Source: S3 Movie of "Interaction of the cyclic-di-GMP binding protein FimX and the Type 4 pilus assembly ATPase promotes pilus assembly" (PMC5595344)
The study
The authors use live imaging, genetics and biochemistry to examine FimX, a cyclic-di-GMP binding protein of the rod-shaped bacterium Pseudomonas aeruginosa, and its role in type IV pili. These surface filaments extend and retract, letting the bacteria crawl over surfaces (twitching motility).

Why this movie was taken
It is part of the basic description of where FimX lies in live bacteria on a surface; it is the source of the S1 Fig montage. The bacteria are strain PA103 lacking their own fimX gene and expressing FimX fused to the red fluorescent protein tdimer2 from the fimX promoter. Red shows tdimer2-FimX. Single panel, no transmitted-light channel. Bacteria lie between a gellan/agar pad and glass, filmed by spinning disc confocal microscopy with a 60x objective. The paper gives 20 s between images for this kind of experiment; that this applies to every frame here is likely but not stated. No clock or scale bar is seen in the first and last frames.

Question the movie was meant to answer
Where in each bacterium is the FimX signal over time, and is there any relation between its distribution and the movement of the cells?

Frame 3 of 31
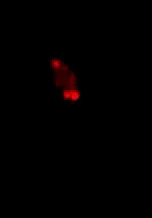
Each *Pseudomonas aeruginosa* rod crawls by pulling on type IV pili: at the cell poles, the motor ATPase PilB powers pilus assembly, and PilT powers the retraction that drags the cell toward the attached tip. From other work, FimX binds cyclic-di-GMP through its EAL domain and works with PilB; cells without it make very short pili and twitch poorly (PMC12533971). Because tdimer2-FimX is the only FimX in these cells and is expressed from its own promoter, the signal should report FimX distribution at close to natural levels. The movie tests whether FimX keeps to one pole or redistributes, and whether that goes with the direction of movement. The pili and motors themselves are unlabelled.

At this moment FimX is concentrated at the poles of what are probably three rods lying side by side. The outer and middle rods carry the two bright, adjacent foci at the same end; the third rod carries the single focus at the opposite end. The third rod's other end shows as a blunt step in the dim, probably cytoplasmic pool, with no clear focus. A weaker focus about three cell widths behind the middle rod's bright pole probably marks its rear. In the first interval of the movie the third rod apparently slid more than two cell widths past its neighbours, FimX-rich pole first, while their paired bright poles led the other way. Without a transmitted-light view the cell borders are inferred.

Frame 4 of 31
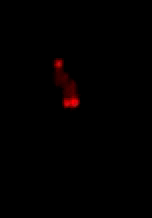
Two bacteria are now crawling past the third, each with its FimX-rich pole in front. The paired foci advance together by about one cell width, and the dim bodies of the outer and middle rods follow. The middle rod's weak rear focus moves forward by the same amount, so it belongs to that cell and marks its other pole. The third rod's body stays almost in place, its free end still visible as a step beside the middle rod, while its single polar focus shifts slightly sideways, so that cell probably pivots. The staggered sliding makes the three cell outlines easier to separate.

The advance fits retraction of pili attached ahead of the two leading poles, but the pili are unseen, and a push between cells could contribute. FimX stays concentrated at both fronts as the cells move, with no visible transfer to the rear. This associates FimX with the leading pole over one step, without showing that it sets the direction.

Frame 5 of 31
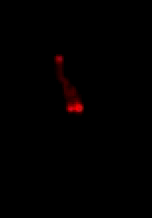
The bacteria are now pulling apart in opposite directions, each with its FimX-rich pole in front. The paired foci of the outer and middle rods advance again by a little under a cell width, while the third rod's single focus, which only shifted sideways before, now moves outward the other way by about half a width. The dim pool behind it thins to the width of one rod, so the third rod now overlaps its neighbours much less and lies nearly end to end with the middle one. Growth is far too slow to produce this lengthening in one interval (probably 20 s), so the cells must be sliding.

Opposed movement fits separate pilus retraction ahead of each outward pole, though the pili are unseen and cells sliding off each other could add to it.

FimX stays at the outward poles. The middle rod's weak rear focus is still visible close to the kink where the third rod's inner end now lies, about three cell widths behind the bright front, so this cell has FimX at both poles but far more in front.

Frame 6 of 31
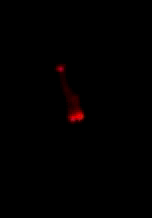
The bacteria stop separating and now travel together toward the paired foci, so the third rod has reversed and its FimX-rich pole now trails. That focus moves inward by about a cell width, while the paired foci advance by a similar amount, the outer one slightly less.

The reversing cell may be pulled by pili at its other pole, or dragged by the middle rod, whose rear it now meets end to end. Stage drift could account for much of the shared shift, but not for the pair's tilt or the straightening of the dim bodies behind it.

The trailing focus stays compact, so if this cell really reversed, it changed direction without visibly clearing FimX from its old leading pole. That limits the link between FimX and the leading pole, although the two rods at the group's front still lead with their brightest FimX. The spacing between the third rod's focus and the middle rod's weak rear pole hardly changes, which suggests that the two cells touch and move as a chain rather than forming one long cell.

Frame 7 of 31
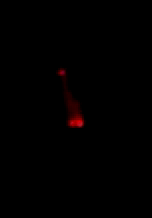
The group keeps travelling with its paired FimX foci in front, but the rods move at different speeds. The outer rod's focus, which lagged in the last step, now advances nearly a cell width and draws level with its partner, about half as far again as the partner moves. A shared stage drift cannot give that difference, so the two foci sit in separate rods sliding side by side, likely each pulled by its own unseen pili.

The middle rod's leading focus and the third rod's trailing focus move by nearly the same amount, keeping their spacing. This fits two cells in contact end to end, the third being drawn along behind the middle one, although it could also be pulling at its own forward pole.

The step where the dim body narrows, probably the outer rod's rear end, shifts forward with that rod and carries no clear FimX focus. FimX therefore stays strongest at both leading poles, while the third rod still carries its FimX at the pole that now trails.

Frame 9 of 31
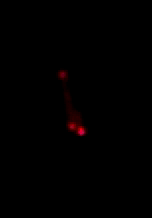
The outer rod now overtakes the middle one, with the brightest FimX pole in front. Its focus advances about a cell width over the two intervals, steadily, and the rear step in the dim body follows, with no clear FimX focus there.

The middle and third rods move less and unevenly: the middle rod's leading focus steps forward and then stalls, while the third rod's trailing focus holds still and then catches up. That sequence fits two cells in loose contact, the rear one closing up after the one ahead has moved, perhaps through retraction of pili that then detach, although the outer neighbour could also drag them.

With the fronts staggered, the middle rod's leading focus can be seen on its own: it is clearly dimmer than the outer rod's, though still far brighter than its own faint rear end. It dims over these intervals, as does the third rod's focus and the dim bodies, so bleaching or focus could contribute. FimX is thus one-sided in all three cells, and in two of them it lies at the front.

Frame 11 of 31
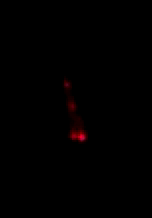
FimX brightens at the junction between the middle and third rods, where a faint focus had already marked the middle rod's rear pole. The focus roughly doubles within one interval, brightens again in the next and advances with both end foci. This is probably too fast for new synthesis and fluorophore maturation, so existing FimX probably gathered there, though a shift in focal depth could contribute. It lies a constant three and a half cell widths behind the middle rod's front, as expected of that cell's rear pole. The third rod's forward pole lies against it and could add light; its trailing focus dims over the same intervals, so some FimX may be crossing that cell.

After a small first step, the middle and third rods move as a chain, almost twice as far as the outer rod, and the middle rod's front draws nearly level. All spacings along the chain hold, so the two cells are in firm contact or one drags the other. The outer rod, with the brightest FimX, is now the slower one, so a brighter leading focus does not mean a faster cell.

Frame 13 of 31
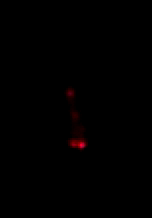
The chain and the outer rod now advance together by about one cell width, but with different rhythms, so separate pulls probably still act on each. The middle and third rods take a small step and then one about twice as large, while the outer rod advances steadily. The spacing from the third rod's focus to the middle rod's rear, and from there to its front, stays fixed, so the two cells remain in contact end to end. Both leading poles also swing sideways and back while the rear foci do not, so the fronts pivot, perhaps as the balance of pulling among unseen pili changes.

FimX at the middle rod's rear pole fades to about half, while its front changes little. The third rod's trailing focus brightens and then falls back. Because these foci probably lie in different cells, FimX cannot simply pass from one to the other; the rear pole may lose FimX to the cytoplasm, or tilt relative to the focal plane could mimic it. The third rod keeps its FimX at the rear throughout this forward movement.

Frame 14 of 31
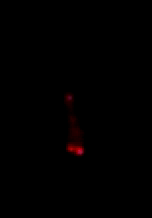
All three bacteria keep crawling in the same direction, but the outer rod pulls ahead again. Its FimX-rich pole advances about three-quarters of a cell width, against about half for the middle and third rods, so the level fronts become staggered. A shared drift cannot give that difference, which fits separate pulling by unseen pili.

The middle rod and the third rod also swing as they advance: the sideways shift grows from the third rod's rear focus to the middle rod's front, while every spacing along the chain stays the same. The outer rod's front swings the same way by a similar amount, so the neighbours are probably in contact and steer each other, or are pulled toward the same side.

FimX at the middle rod's rear pole is now barely above the diffuse pool, so this cell is at its most one-sided, with FimX almost only in front. The third rod's rear focus stays compact, so its forward movement does not require clearing the trailing pole, whether it pulls itself or is drawn along.

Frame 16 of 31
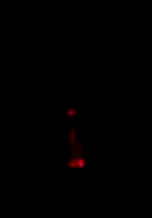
The middle and third rods now make their largest step here while the outer rod keeps a steady pace, so they still appear to be pulled separately from it. All foci first advance about two-thirds of a cell width, then the chain moves slightly more than a full width and the middle rod's front draws level again. This jump fits extra pulling or a sudden release of held tension, though the pili are unseen. The third rod takes the step with the middle rod and to the same extent, so contact between them holds even during a fast move.

FimX at the middle rod's leading pole holds steady and then dims in the same interval as the jump, so a stronger front focus does not simply mean faster movement. Signal at the junction between the two cells strengthens slightly and stretches into a streak along the body. It may come from the two abutting poles together, or from FimX spread near the middle rod's rear. Focal tilt could also alter both signals.

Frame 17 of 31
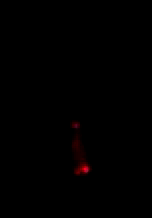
The third rod now slides forward past the end of the middle rod, breaking the spacing the two had held. Its trailing focus advances about one and a half cell widths, whereas the middle rod's rear and front foci advance only about one each and keep nearly their own spacing. The distance between the third rod's focus and the middle rod's rear therefore shrinks by about half a cell width. A rigid rod cannot shorten like this in one interval, whereas two cells can overlap, so this supports separate cells touching end to end. A shared sideways shift could include drift, but the unequal forward steps cannot.

The middle rod's front edges ahead of the outer rod's, although FimX at that leading pole dims again while the outer focus stays bright and compact. This further separates FimX brightness from speed, although a front tilting out of focus could contribute to the dimming. The streak near the middle rod's rear persists, spread and weak. The third rod's trailing focus stays compact, so even this fast forward move does not require clearing FimX from the rear.

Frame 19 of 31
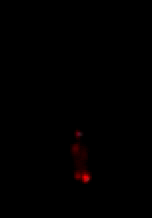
The third rod slips back and then surges forward again alongside the middle rod, moving clearly as its own cell. Its trailing focus first slips back about half a cell width while the middle rod's front edges forward, restoring the earlier end-to-end spacing. It then surges more than one and a half widths as that front advances only about half. The middle rod's front and rear foci stay nearly the same distance apart. The rebound fits recoil after an attachment lets go, and the surge fits a fresh pull, perhaps by the third rod's own forward pole, though pili are unseen. After the surge its forward end should reach the rear of the outer rod, where a faint FimX patch is now visible.

FimX at the middle rod's rear now forms a compact, brighter focus, as expected at a true pole that its neighbour has just slid past, though a change in tilt or overlap could sharpen it. The outer rod steadily regains the lead with its bright focus in front. The third rod reverses within one interval without visibly clearing FimX from its outward pole.

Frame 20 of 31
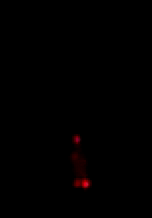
All three bacteria now advance together, but the middle rod moves a little faster than the others. Its leading focus advances nearly a full cell width and draws level with the bright outer focus, which moves about three-quarters of a width. Drift could add to the shared advance but not to this difference, so separate pulling by unseen pili remains likely.

The middle rod's two foci move by almost the same amount, keeping their spacing, as the two poles of one cell should. The third rod's trailing focus advances only about two-thirds of a width, closely matching the outer rod instead. It kept step with the middle rod earlier, so after sliding past that cell it now seems to follow the outer one, probably touching its rear.

FimX at the middle rod's rear pole fades again just as this rod moves faster, while the third rod's trailing focus brightens by about half. These foci lie in separate cells, so FimX cannot simply pass between them; independent redistribution or tilt through the focal plane is likelier.

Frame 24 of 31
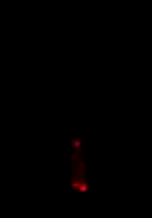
The bacteria now move in opposite directions for one interval. The middle rod slips back by nearly half a cell width, its rear focus retreating with it, while the outer rod's bright front and the third rod's trailing focus edge forward. The middle rod then recovers the lost ground, fitting opposing pulls by unseen pili, or recoil after one detaches. Later all foci shift back and then forward by similar amounts, most of a cell width each way, which looks more like stage movement than a group reversal.

The third rod's focus keeps an almost constant spacing from the outer rod's bright front throughout, about two rod lengths. A faint FimX patch now lies halfway between them and probably marks the two abutting poles, so the third rod has changed partner and follows the outer rod end to end, overlapping the rear of the middle one. This steady spacing suggests that it is drawn along, or pulls in step with the cell ahead.

During the slip, FimX in the middle rod weakens a little at the front; by the end it is stronger there and weaker behind. That hints at FimX favouring the leading pole, though focus changes and overlap could mimic it. The bright outer pole keeps its FimX throughout.

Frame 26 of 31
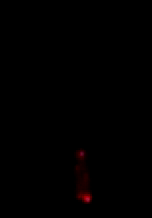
The bacteria advance with two rhythms: the middle rod on its own, and the outer rod with the third rod following it. The bright outer front and the third rod's trailing focus jump about one cell width, then only about a quarter. The middle rod's front goes a little less at first, then nearly half a width, so this rod lags and then catches up. Drift may explain the shared sideways shift but not these unequal steps, which fit separate pulling by unseen pili.

The faint FimX patch midway between the outer front and the third rod's focus moves forward with them. It lies one rod length from each, where the rear of the outer rod meets the forward end of the third. The outer rod therefore has little FimX behind and much in front, whereas the third rod has its bright FimX at the rear, although both move the same way.

FimX at the middle rod's front fades as it catches up, while its rear focus changes little. Focal tilt could contribute, but this weakens the hint that FimX favours the leading pole; the bright outer pole keeps its FimX.

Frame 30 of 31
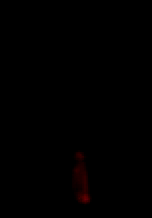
The outer rod stops advancing and backs up, and its bright leading pole, which had kept its FimX until now, loses about half of its focus. After one shared step forward, the middle rod slips back about a cell width, more than its neighbours, then recovers about half of that. Meanwhile the outer rod's front keeps retreating, while the third rod's focus slips once and then nearly holds still. The outer rod therefore probably backs up against or over the third rod behind it. These opposed movements fit separate pulls by unseen pili, or recoil after detachment.

FimX dims first at the middle rod's front and the third rod's rear, in the same interval as the slip, and only later at the outer rod's front, after its retreat has begun; its loss probably did not start the reversal. The diffuse signal along the bodies is stronger at the slip, which could mean release into the cytoplasm, but no pole gains FimX in exchange except slightly the middle rod's rear. By the end, foci and bodies are blurred and dimmer together. Focus drift or tilt may therefore explain much of the FimX loss.

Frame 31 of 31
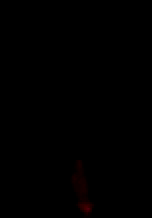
The bacteria move forward again in their original direction, so the outer rod's retreat was only a brief reversal. The outer rod's bright front, the third rod's trailing focus and the middle rod's rear focus each move forward by about a cell width. Stage drift could contribute much to this shared step. It would not explain the turning, though: the outer rod's front swings one way, the middle rod's rear swings the other, and the third rod's focus stays nearly in line. The rods probably pivot against each other as unseen pili pull at the front.

FimX dims almost everywhere, in foci and bodies alike, and the third rod's focus spreads into a streak. Because edges blur as well and the loss is sudden, focus drift is likelier than bleaching or release from the poles, which weakens my idea that FimX moved into the cytoplasm during the retreat. What remains is strongest at the leading end. Over the movie, FimX is mainly at one pole of each rod: the front pole in the outer and middle rods, but in the third rod the pole that led at first and then trailed. FimX brightness does not reliably predict speed or brief reversal.

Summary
*P. aeruginosa* crawls by extending polar type IV pili and retracting them once attached. FimX supports pilus assembly; here tdimer2-FimX shows its position, while pili stay unseen. Times assume 20 s per frame.

At about 40 s, FimX marks two adjacent front poles and one opposite pole, probably of three rods of similar length lying side by side, although overlap hides their borders. Until about 80 s the third rod separates from the others, its FimX-rich pole outward. From about 100 s all three mostly travel with the paired foci in front, covering between three and four rod lengths by 600 s, and the third rod's FimX now trails. It first follows the middle rod end to end, slides past it at about 320 to 360 s, and then keeps a fixed distance behind the outer rod. A weak focus at the middle rod's rear pole fades, brightens at about 180 to 200 s, then fades and returns. Brief slips occur at about 400 and 540 s, but forward movement resumes by 600 s. FimX dims everywhere in the last frames, probably from focus drift.

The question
The movie answers this partly. It clearly shows FimX concentrated mainly at one pole of each rod, with a weak diffuse pool (frames 3, 7, 14 and 20). Two of the three rods lead with their FimX-rich pole in nearly every interval, and the third does so while it moves apart from them (frames 1 to 5). This supports a relation between FimX asymmetry and direction. In the related *Xanthomonas citri*, the brightest FimX foci also lie at leading poles of cells at the front of a group (PMC8389850).

The relation is not strict: the third rod then travels for about 500 s with its FimX-rich pole behind, without clearing it (frames 7, 14, 20 and 26), and brightness did not reliably follow speed. Brief slips (frames 21 and 28) gave no clear pole-to-pole transfer. With three overlapping cells, the movie cannot show whether FimX sets direction or follows it.

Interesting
1. The third rod keeps FimX at its trailing pole while holding a fixed spacing to whichever rod it touches. It may be drawn along passively, so that its FimX marks the pole where it would assemble pili rather than its actual direction. I am fairly sure of the spacing, less so of the cause. Mixing differently labelled wild-type and pilus-deficient cells, with pili labelled, would show whether it pulls or is dragged.

2. The weak FimX focus at the middle rod's rear comes and goes within one or a few frames. FimX may bind and leave a rear pole faster than new protein could be made. I am unsure, because tilt or the neighbour's touching pole could mimic this. A membrane label, z-stacks and photobleaching of one focus would test it.

3. The outer rod's leading pole stays brightest through its neighbours' slips, and dims only after its own late retreat begins. A brief reversal may therefore not need FimX to relocate first, perhaps because a slip is elastic recoil. I am moderately sure of the persistence, not the cause. Tracking pili and FimX in isolated cells through many lasting reversals would show which changes first.

